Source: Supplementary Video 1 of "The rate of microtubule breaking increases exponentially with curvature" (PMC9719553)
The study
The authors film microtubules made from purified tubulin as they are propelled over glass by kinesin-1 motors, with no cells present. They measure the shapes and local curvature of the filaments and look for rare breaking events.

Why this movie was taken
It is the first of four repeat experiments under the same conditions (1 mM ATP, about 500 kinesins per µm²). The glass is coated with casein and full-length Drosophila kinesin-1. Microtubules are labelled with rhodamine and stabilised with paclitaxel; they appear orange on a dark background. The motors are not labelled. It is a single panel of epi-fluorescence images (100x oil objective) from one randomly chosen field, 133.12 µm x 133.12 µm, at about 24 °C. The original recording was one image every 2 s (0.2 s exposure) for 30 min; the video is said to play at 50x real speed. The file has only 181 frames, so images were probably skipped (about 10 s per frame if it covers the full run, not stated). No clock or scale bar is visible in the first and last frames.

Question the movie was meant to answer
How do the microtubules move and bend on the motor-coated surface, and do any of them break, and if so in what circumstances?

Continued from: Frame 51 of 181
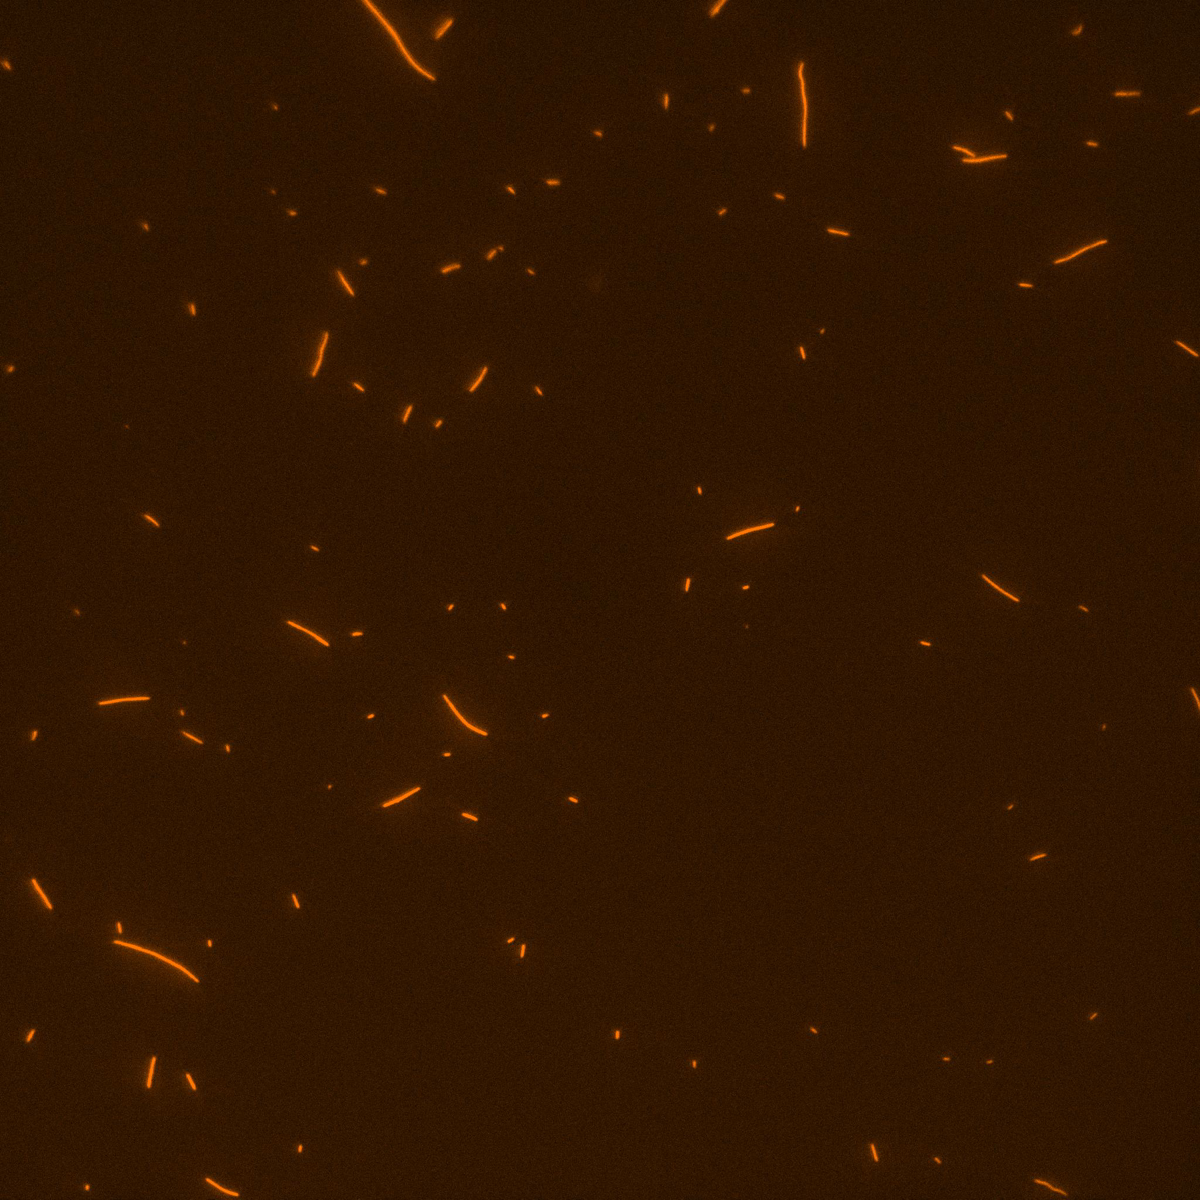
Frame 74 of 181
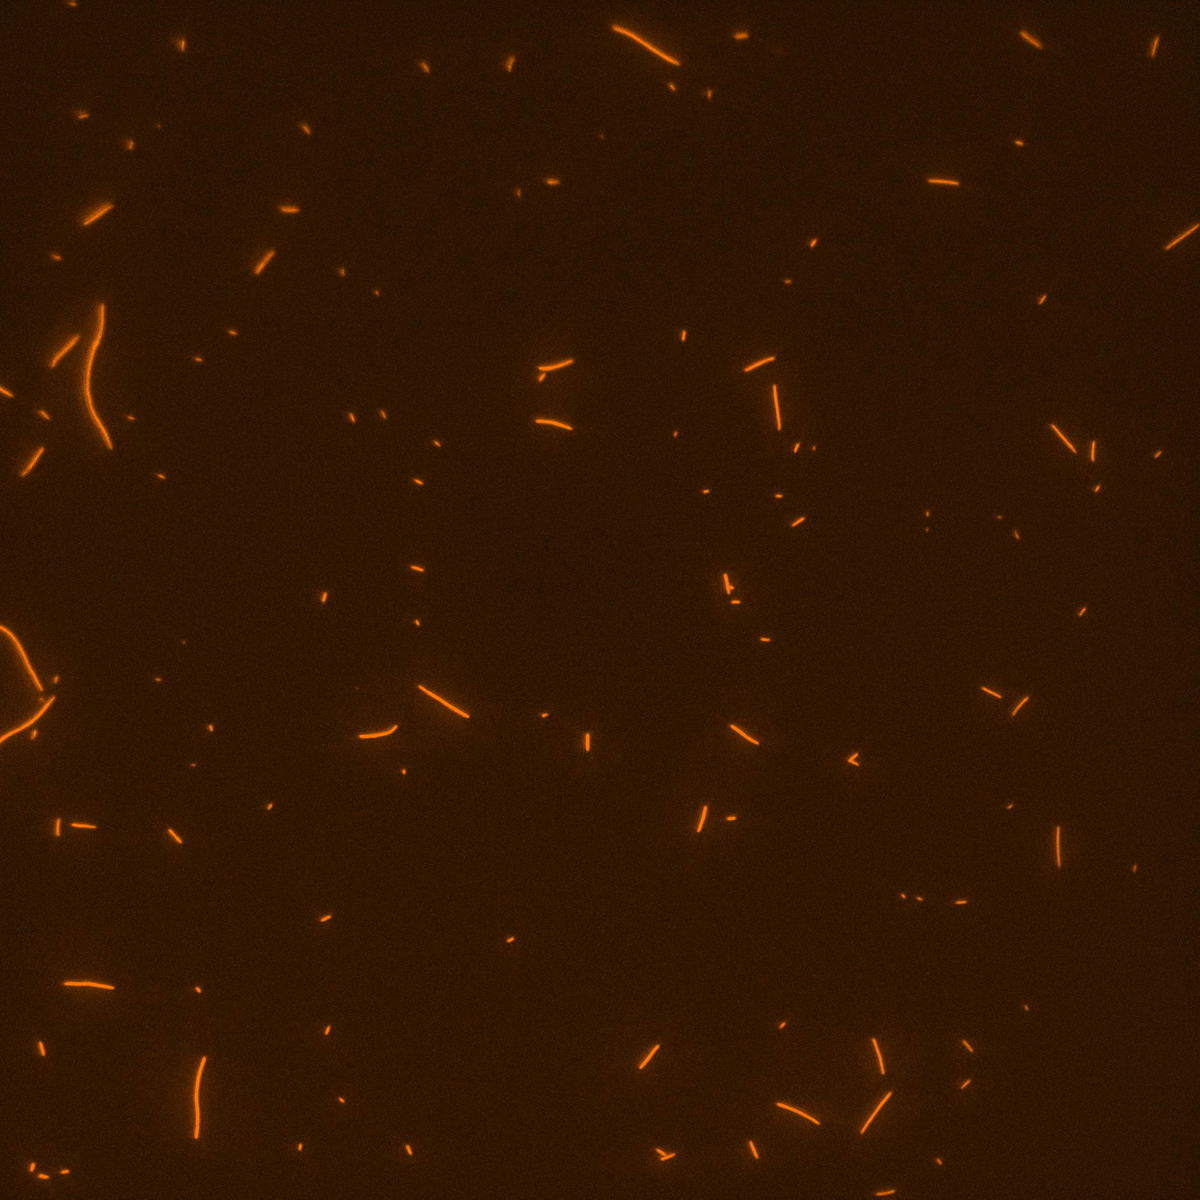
The kinesins have probably broken a third microtubule, by winding it around its own caught front. A filament of about 8 µm near the lower left had its tip hooked at frame 61 and was coiled into a spiral under 3 µm across at frame 62. At frame 63 a piece of about 0.9 µm lay where the tip had been caught, while the remaining 7–8 µm formed an arch pointing away from it. The arch then left the field at about normal gliding pace. The small piece crept about 1 µm per frame until frame 66 and then sped up. Nothing lay at that spot at frame 60, and no other filament touched the coil in the frames available. A stalled tip with motors pushing behind it can thus probably break the lattice unaided. Rings seen earlier came undone whole, so the outcome probably depends on chance, a weak lattice site or how firmly the tip is held. In other kinesin assays too, buckled microtubules usually break where curvature is high (PMC13159159).

A microtubule of about 16 µm made a U-turn between frames 63 and 66 and straightened without shortening. Another of about 17 µm, entering near the upper left corner, advanced about 36 µm in four frames. At the left edge, a sharp V is not a break: one arm is the tail of a long filament gliding out, the other a newcomer gliding in.

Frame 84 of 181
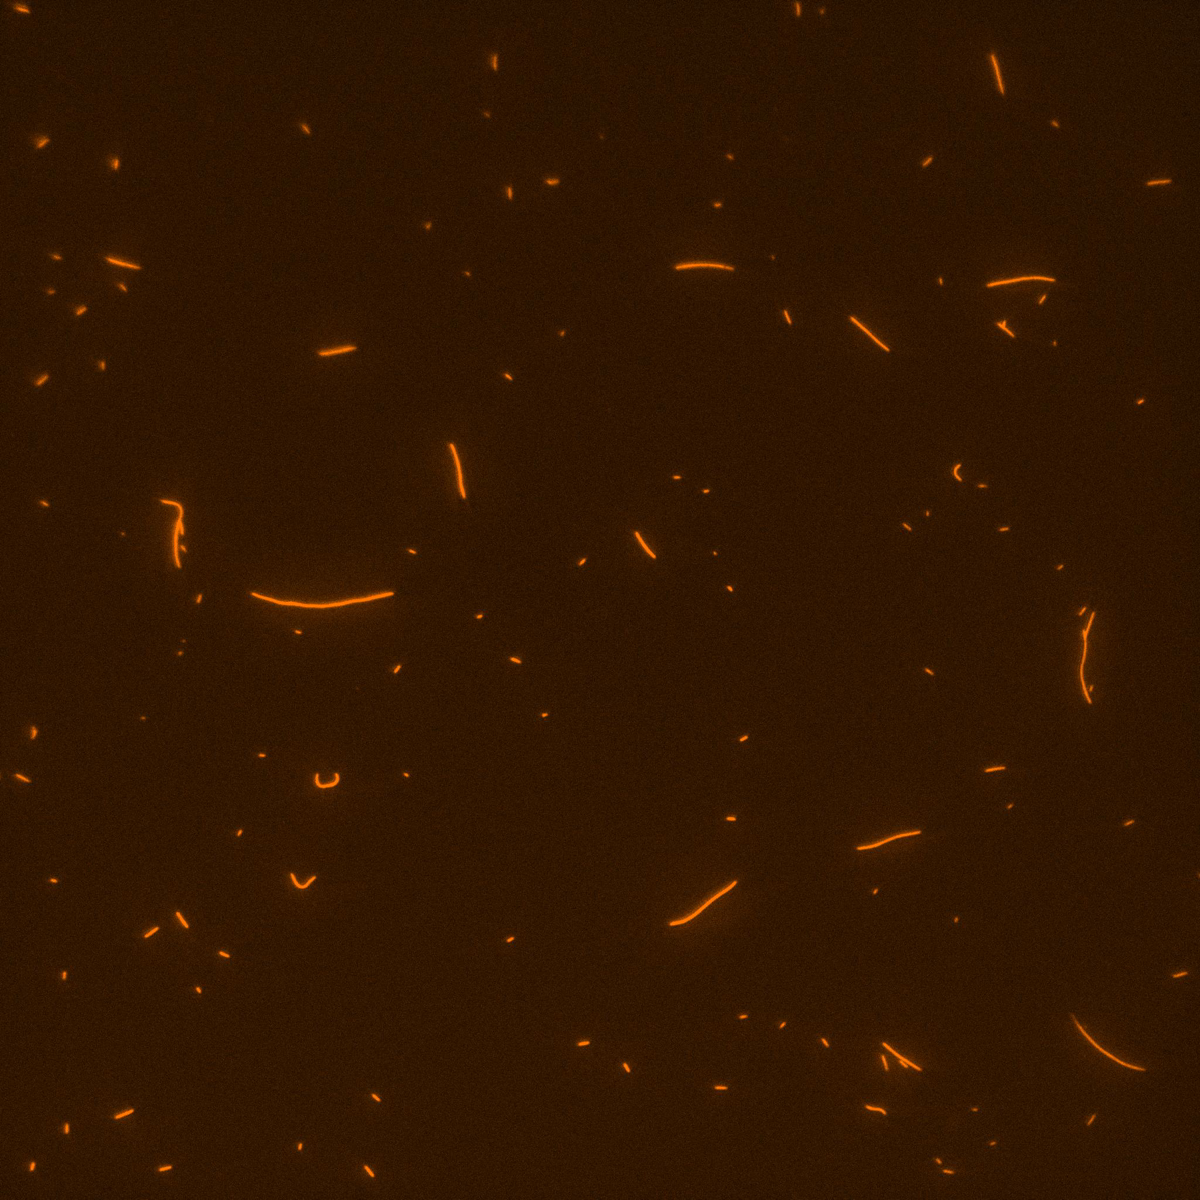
The kinesins have turned a roughly 16 µm microtubule through a complete U-turn without breaking it. Its tip veered at frame 77, and by frame 79 motors had driven the body through a bend about 2–3 µm in radius while a 9 µm filament lay across the loop. The long filament then unbent, headed back across the field at about 9 µm per frame and is now a shallow arc at its original length. A long lattice can therefore take sustained bending plus a crossing; its tip was never stopped, which may be why it survived where filaments with caught tips did not.

A filament of about 4 µm hooked, straightened and curled repeatedly while travelling little, now forming a U. It is probably one filament whose tip keeps catching, though identity across gaps is uncertain. So far it has bent repeatedly without losing length.

The newcomer that formed one arm of the left-edge V glided away at about 8.5 µm. I see no confirmed new break.

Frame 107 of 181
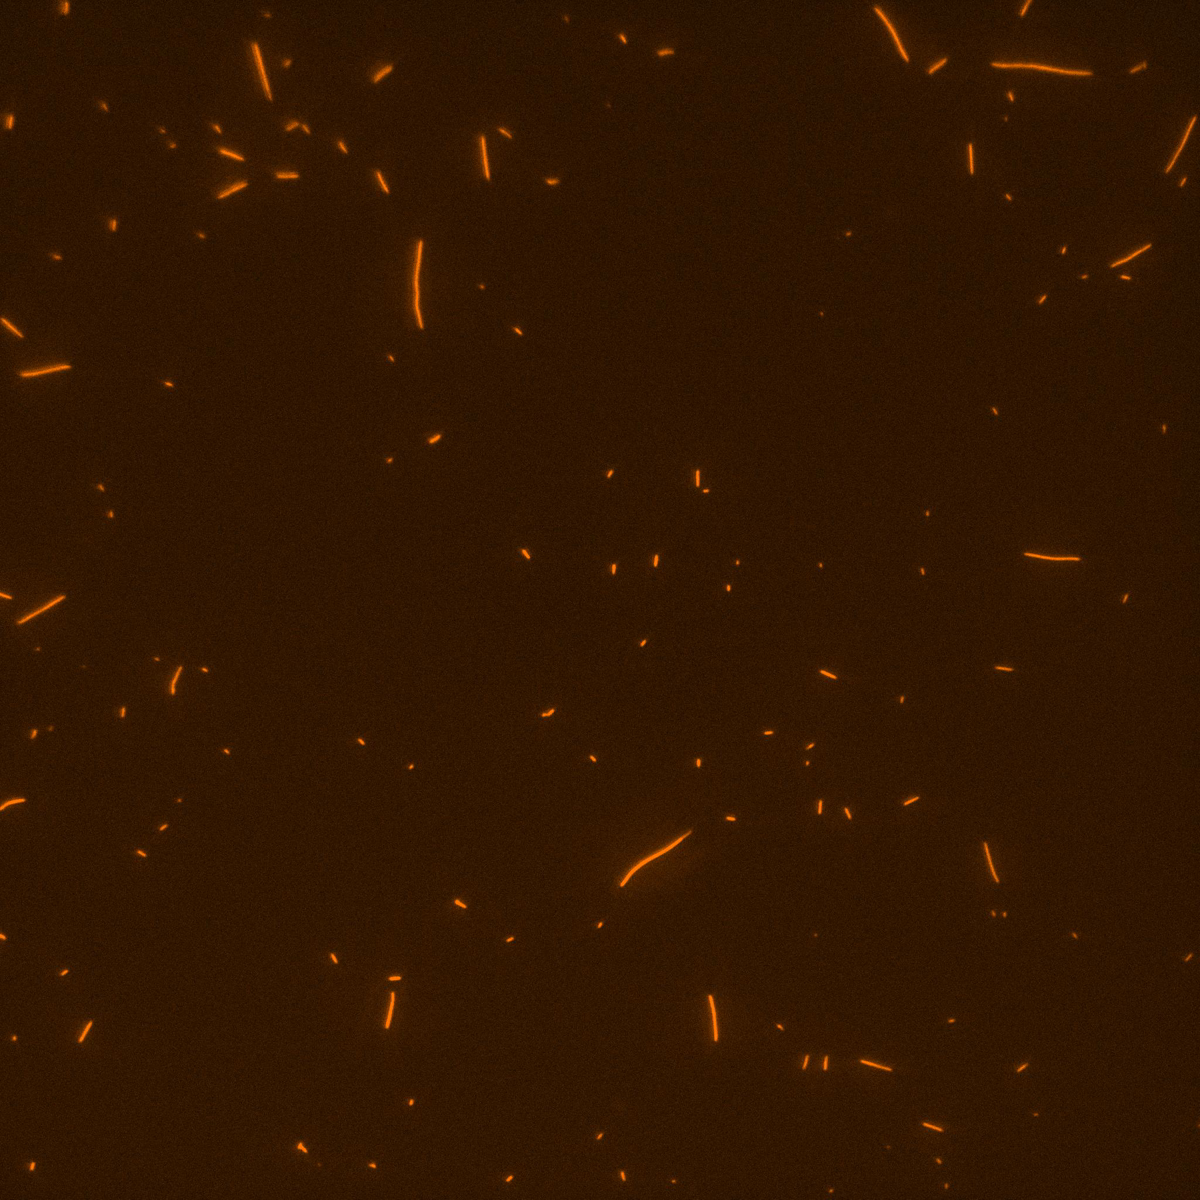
The kinesins are still transporting at full speed late in the run, which suggests that ATP is not yet limiting. The 16 µm microtubule that made the U-turn glided on at about 9 µm per frame and reached the right border without visible shortening, so its hairpin left no defect that failed during this later run. A filament of about 9.5 µm likewise covered about 36 µm between frames 103 and 107 at constant length. At least eight tiny fragments have held their places, so the glass has not drifted.

The curled 4 µm filament near the lower left opened at frame 85 with its length unchanged and was gone from its site by frame 88. Almost every microtubule is now straight or gently curved. Tight bends therefore seem to be transient, probably lasting only until a caught tip frees itself.

At frame 99, pieces of about 2 and 5 µm nearly met at a sharp corner, but one frame earlier both were already separate, at the same lengths and gliding toward each other. They were neighbours passing, so I add no break.

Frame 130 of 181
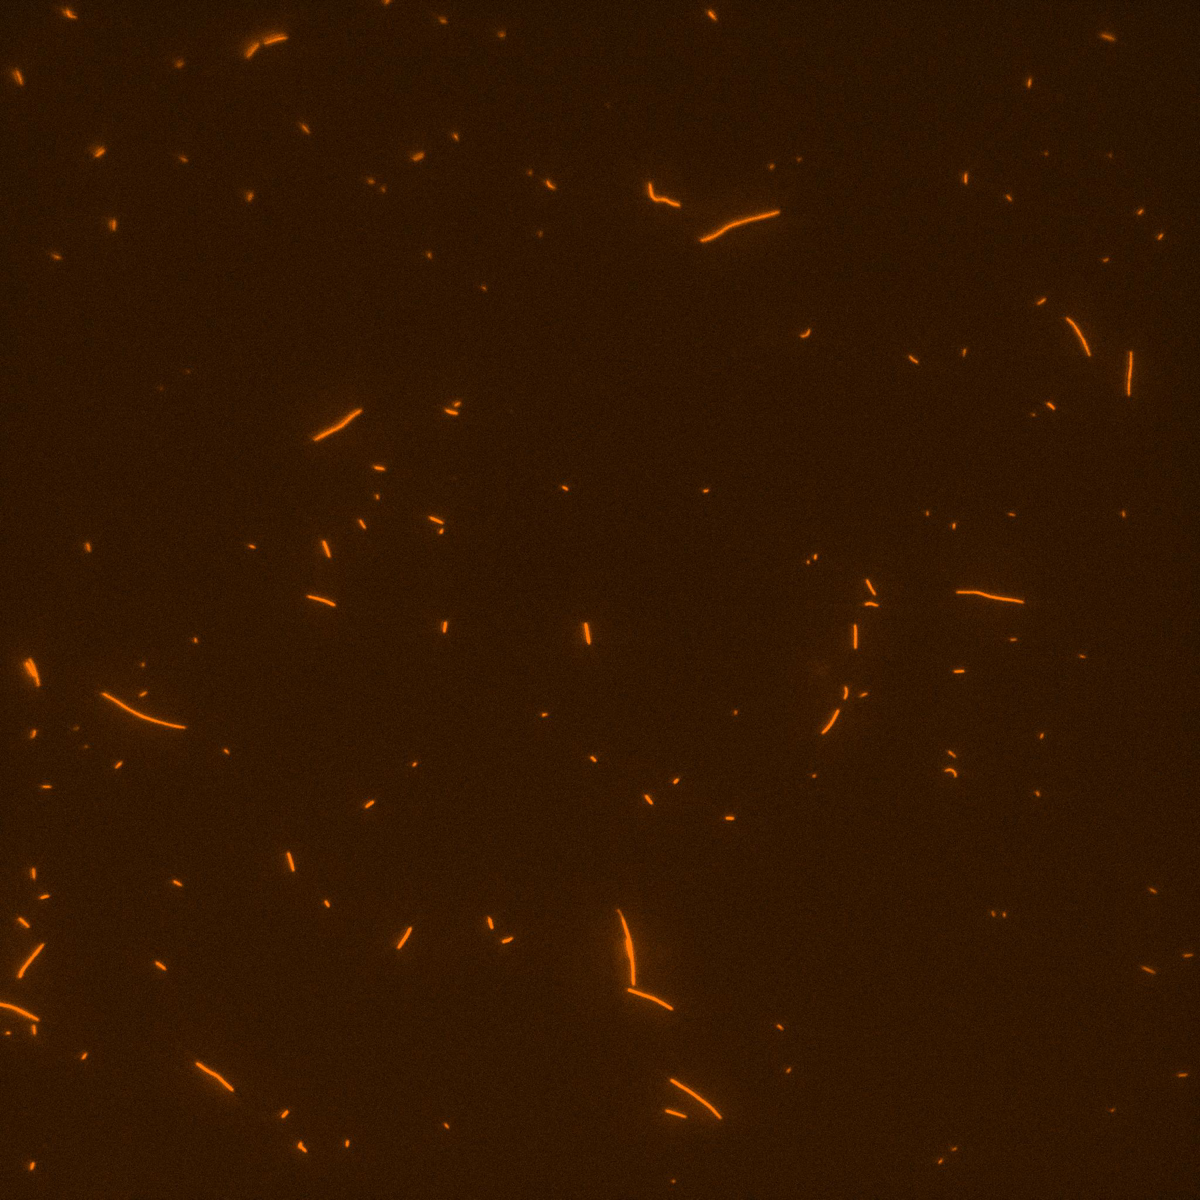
The kinesins keep sending microtubules through crossings and near-collisions without a demonstrable break. At frame 122, near the left edge, filaments of roughly 8 and 10 µm lay across each other in an X. By frame 126 a filament matching the longer one was about 35 µm farther along its heading, with no obvious shortening. Two others, also about 8 and 10 µm, then nearly met end to end, but had been gliding separately a frame before, so they were neighbours passing.

Two sharp corners now look like fractures and are not. An 8–9 µm and a 5 µm filament almost touch at an angle low in the field, yet one frame ago both were already separate and the same lengths. A 4–5 µm filament kinked at nearly 90° was straight one frame ago, so its leading tip has just veered and the shaft is following.

More than thirty tiny fragments now hold their places for several frames at a time, against fewer than ten at the start. They probably sit on inactive motors or stick directly to the glass.

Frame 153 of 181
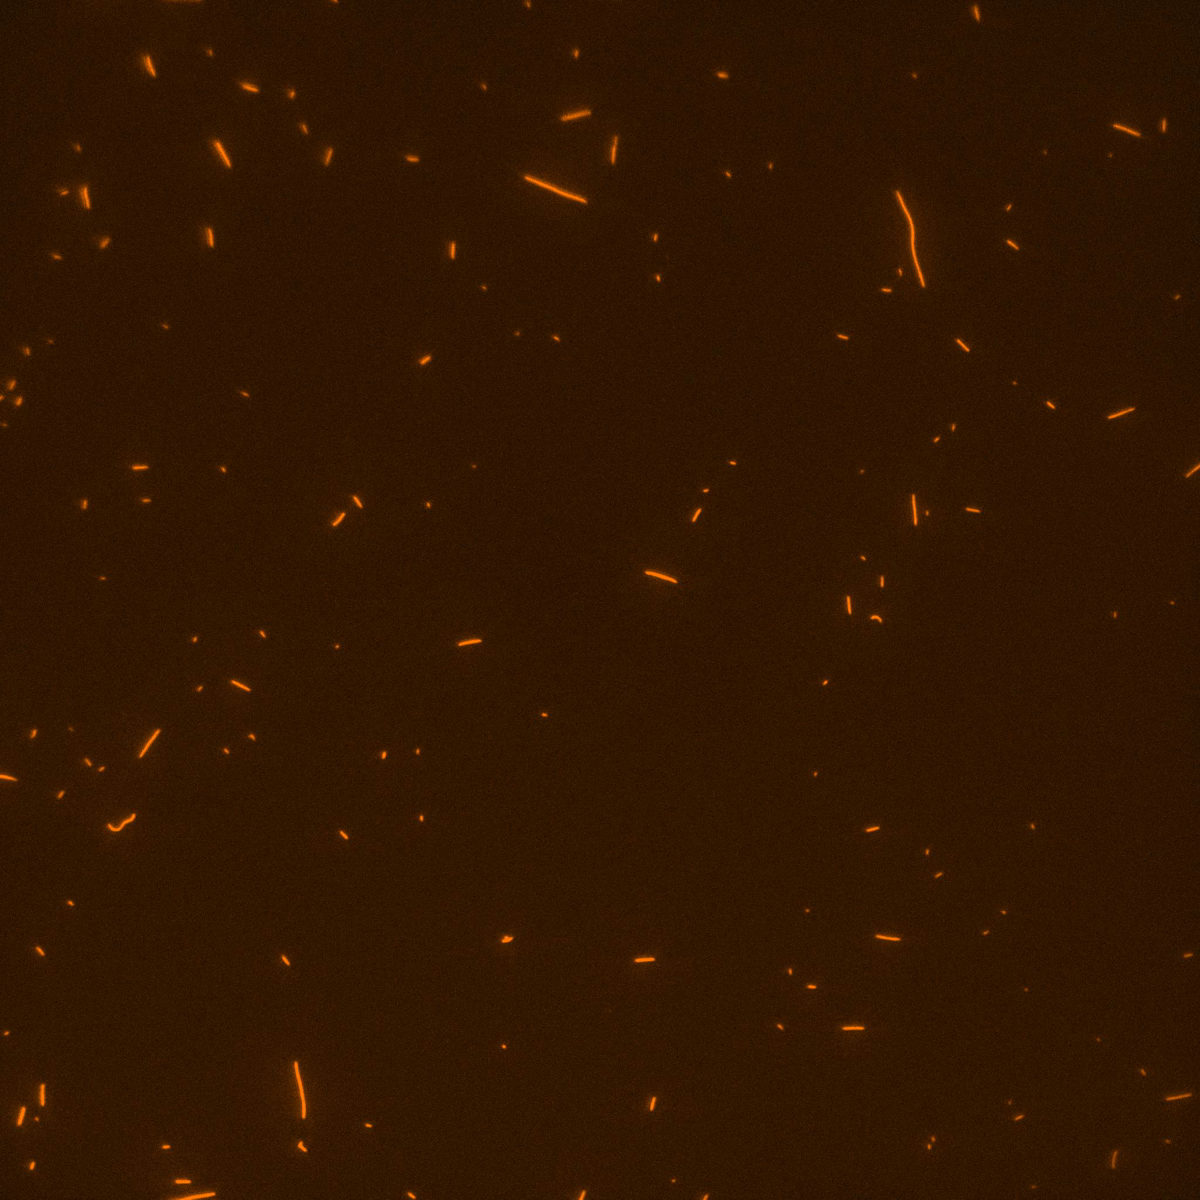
The kinesins are still transporting at full pace, so neither ATP nor motor activity is visibly running down. The 9 µm microtubule high in the field covered about 35 µm in each of two successive four-frame spans, without shortening. Another, of about 12 µm, kept that pace and its length from frame 141 to 145 after a short piece had lain against it.

The harshest bend is in a longer filament that survived it. Near the left edge, the front of a 9 µm microtubule ran through a loop less than 1 µm in radius at frame 140, lying across its own shaft, and one frame later the filament was open again at about the same length. Its tip kept moving, so the loop was only a path taken at speed. Short filaments that fail to advance bend for longer: one of 2–3 µm stayed curled at one site from frame 135 to 141, another formed a ring about 1.5 µm across at frame 149, and a 4 µm filament is now an S, probably because its front is caught while motors behind buckle it.

At frame 145 three 2 µm pieces lay almost end to end, as a shattered filament might, but several separate pieces of that size were already nearby a frame earlier. The filament that had kinked at frame 130 straightened in one frame without shortening. I add no break.

